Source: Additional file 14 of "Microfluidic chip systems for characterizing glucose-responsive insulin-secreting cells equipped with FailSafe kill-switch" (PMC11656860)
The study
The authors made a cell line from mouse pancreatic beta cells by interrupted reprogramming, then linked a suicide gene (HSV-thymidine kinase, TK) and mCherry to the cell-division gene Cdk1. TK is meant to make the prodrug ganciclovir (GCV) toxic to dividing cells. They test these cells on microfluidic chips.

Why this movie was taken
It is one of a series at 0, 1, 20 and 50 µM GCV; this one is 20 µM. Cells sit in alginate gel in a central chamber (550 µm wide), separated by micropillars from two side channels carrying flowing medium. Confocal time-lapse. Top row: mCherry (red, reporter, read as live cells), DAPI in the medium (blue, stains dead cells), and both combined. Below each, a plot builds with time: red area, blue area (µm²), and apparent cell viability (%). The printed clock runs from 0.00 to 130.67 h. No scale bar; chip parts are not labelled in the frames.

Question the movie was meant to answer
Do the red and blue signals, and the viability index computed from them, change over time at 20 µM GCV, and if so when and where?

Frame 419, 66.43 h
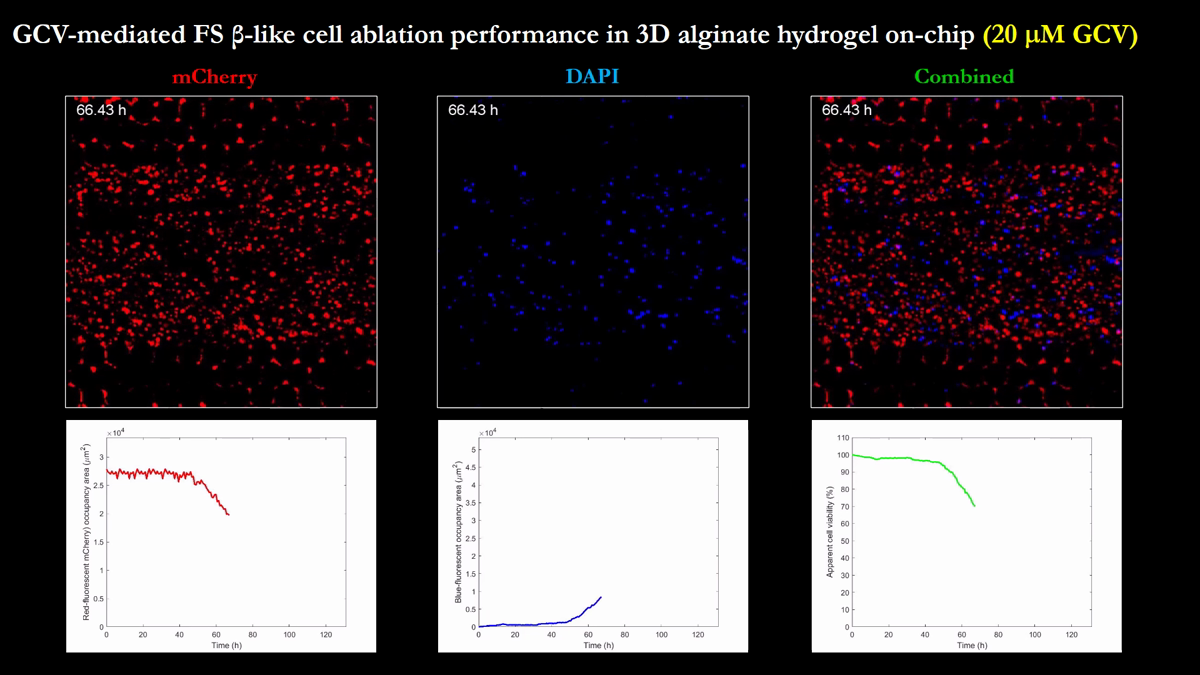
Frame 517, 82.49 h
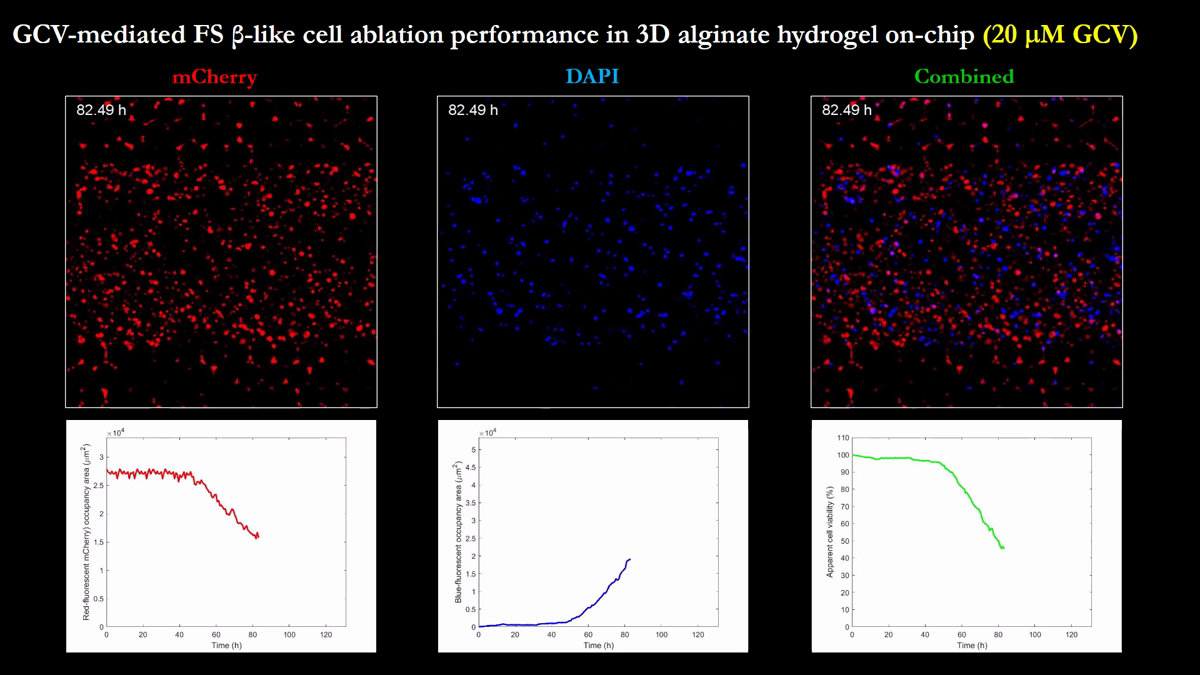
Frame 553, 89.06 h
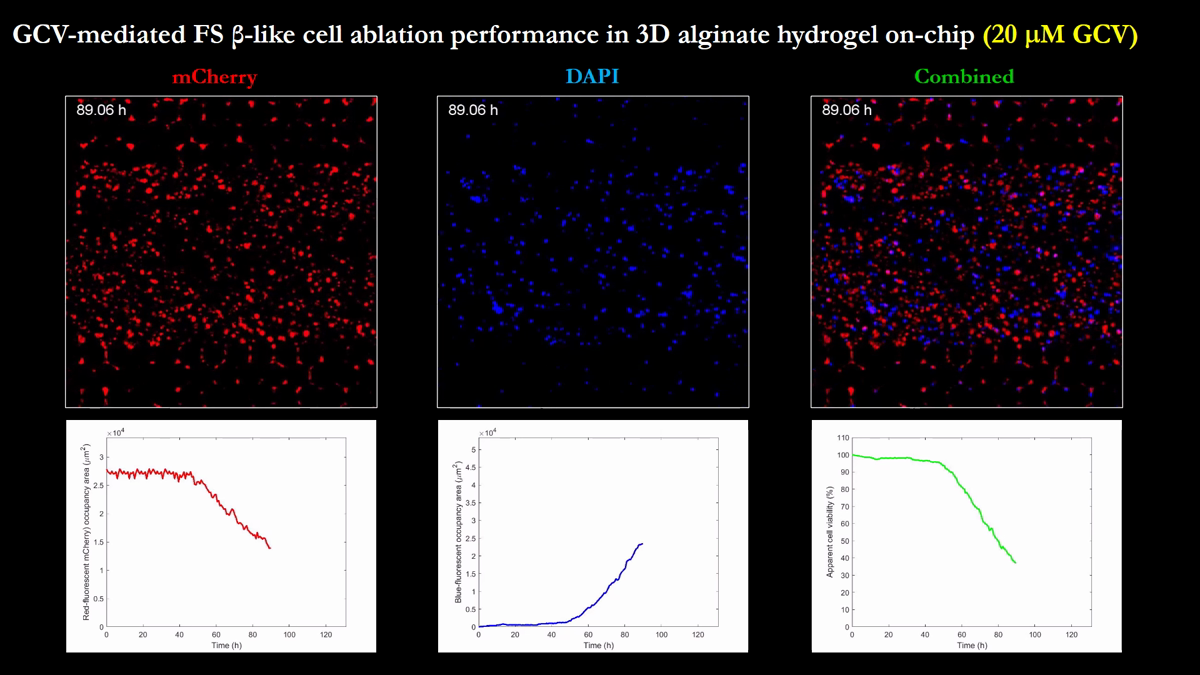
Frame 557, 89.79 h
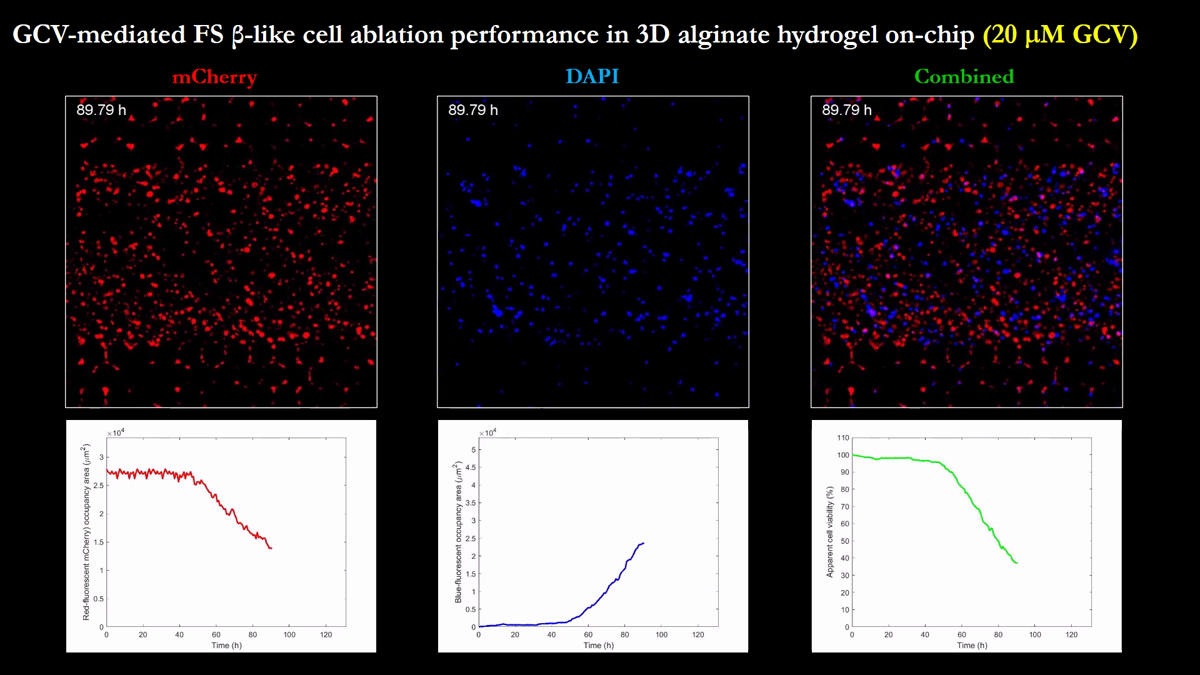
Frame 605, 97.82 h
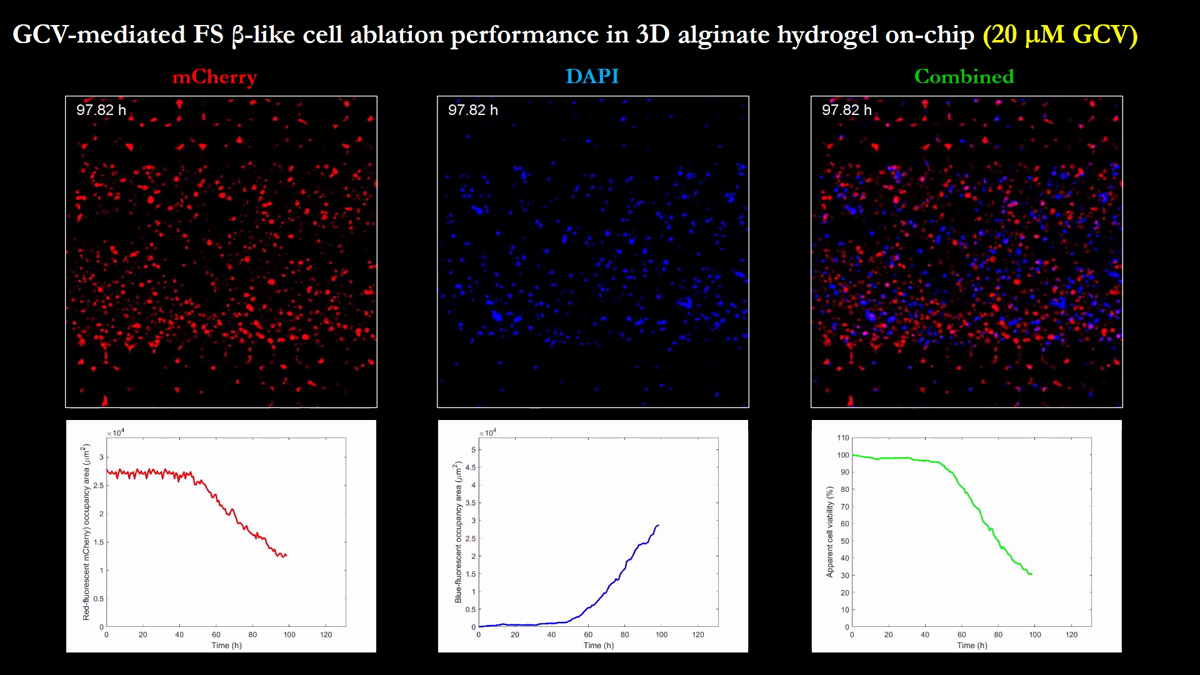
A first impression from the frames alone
Late-dying cells admit DAPI before losing mCherry, reversing the apparent early pattern. Seen and measured in the notes: up to about 82 h mCherry and DAPI overlap hardly more than chance (about 13% against 11%). By 113.88 h about 45% of mCherry objects carry DAPI (against about 24%), and by the end about 80%. Early deaths therefore seem to lose visible mCherry before or as DAPI binds, whereas late ones admit dye while keeping reporter. Inference: two death modes may exist, such as early lysis with cytosol loss and late slow permeabilisation of arrested cells that retain condensed or crosslinked protein. Alternatively, late cells may start with more mCherry, especially if a Cdk1-linked reporter accumulates during a long S/G2 arrest, so they simply take longer to fall below threshold. Accumulated corpses with slow mCherry decay are a third option. Summed areas cannot separate these.

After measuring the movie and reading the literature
Early deaths often lose red, later ones less
In one field of cells given 20 µM ganciclovir, about half of the red cells (68 of 133) lost most of their red protein when dead-cell dye entered before 80 hours, but only 13 of 54 did so at 96-117 hours, so late in this movie red does not reliably mean alive.

The movie is meant to show red, living cells giving way to blue, dead ones. The first reader saw that late at 20 µM the colours coincide. They do: overlap is at chance at 66 h, 40 v 27% at 114 h and 85 v 51% at the end (stricter measure).

Two tests bear first on how far to take this. Replication failed: neither the 1 nor the 50 µM movie shows an early-to-late switch (0 of 2), and 1 µM runs the opposite way, though both have little red in dying cells. A focus measure, a second 20 µM field and death markers could not be had.

Within this field I aligned each DAPI onset in time and followed the gel through its jumps. Of red sites, 68 of 133 lost more than half their red at onset between 30 and 80 h, against 13 of 54 between 96 and 117 h; shifted positions give 8 and 14%. Excess red kept is 29 v 88%. The contrast holds for three thresholds and two registrations.

It is not a clean division. Nearly half of early red sites did not lose half their red, partly because many are chance neighbours. Retention is strong in the lower band (1 of 26 lost) and weaker in the upper (5 of 14). Cells between pillars go the other way. Deaths after 117 h lose more again (10 of 28 at 117-120 h, null 15%), and their red halves by 129 h. So the claim covers the central band at 96-117 h only.

Bleed-through is not the main cause: at 115 h equally blue early corpses have little red (4 v 25). Late cells did not start brighter (104 v 109). Old nuclei brighten after 116 h, inflating the final overlap.

What is seen is a change in how often red is lost as dye enters. The cause is inference. Loss of a soluble protein marks rupture and retention marks apoptosis in the nearest paper opened, PMC5253725, so more rupture early and more leak-resistant corpses later is plausible. A focus change near 90 h, or dye entering stressed living cells, remains possible; the no-GCV control shows dye alone is not enough.

The source text read, Fig. 3 and Additional files 5 and 11 do not report it. The index counts double positives in both terms; removing them takes the last frame from 23 to 12.5%. What is new is one time-dependent case, in one field, of a known kind of event.

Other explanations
1. Chance crowding of DAPI: tested, rejected as sole cause; overlap reaches 1.5-2.3 times chance and the event test subtracts the shift null. About 2%.
2. Bleed-through of DAPI into red: tested; equally blue early corpses have little mCherry in the same frames (4.2 v 24.8). A small contribution is possible (red-negative gain 4.2 v null 0.8). About 4%.
3. DAPI gain or dye change: contributes after about 116 h, not to 96-117 h retention. About 5% as main cause.
4. Late cells start with more mCherry: not supported; pre-onset 104 v 109, p=0.47; matched bands lose 62 v 40% (39 v 15 cells), 54 v 13% (41 v 15), 42 v 21% (53 v 24). The dimmest band differs least. A pre-death rise in late cells spans the gel jump and is unresolved. About 12%.
5. Accumulated corpses with slow decay: adds to overlap, but many early cells lost mCherry at onset, so it cannot explain the event result.
6. Gel or focus shift at 89-92 h: motion is real (flow up to about 4 px) and close to the change; mCherry was present before late onsets and 99-112 h windows are largely jump-free, but no focus measure was made. About 15%.
7. Late dye entry into stressed living cells: the no-GCV movie stays DAPI-free, so dye alone is not enough; otherwise untested. About 12%.

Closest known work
Nearest opened: PMC5253725. Same: sudden loss of a soluble fluorescent probe marks necrosis; apoptotic cells keep it, and secondary necrosis releases it later. Differs: other cells, drugs and sensors. Left as new: only the time-dependent change in mCherry loss at DAPI entry in one TK/GCV field.
PMC8289853 (opened by passages): permeability results depend on the dye. Same caution; no mCherry retention.
PMC11656860 (source, opened): same movies, no overlap analysis found.
Search abstracts only: PMC10611922 (pyroptotic corpses release soluble proteins, keep organelles); PMC10307626 and PMC10987646 (NINJ1 membrane rupture); PMC4951338 (p53 in TK/GCV killing).

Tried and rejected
Rigid registration alone made red seem to rise at DAPI onset at 90-105 h; the gel had moved relative to the pillars at 89-92 h, and local flow removed it. Combined panels of the 1 µM movie show red appearing at late onset (step +7.6 +/- 1.1, n=334), absent from its mCherry panel: this weakens Combined panels as independent support. Pillar cells are excluded from the claim because cells move there (red-negative sites gain 17 at onset) and their counts run the other way. Single-cell crops show both outcomes, with several ambiguous. Two broad searches returned nothing close.

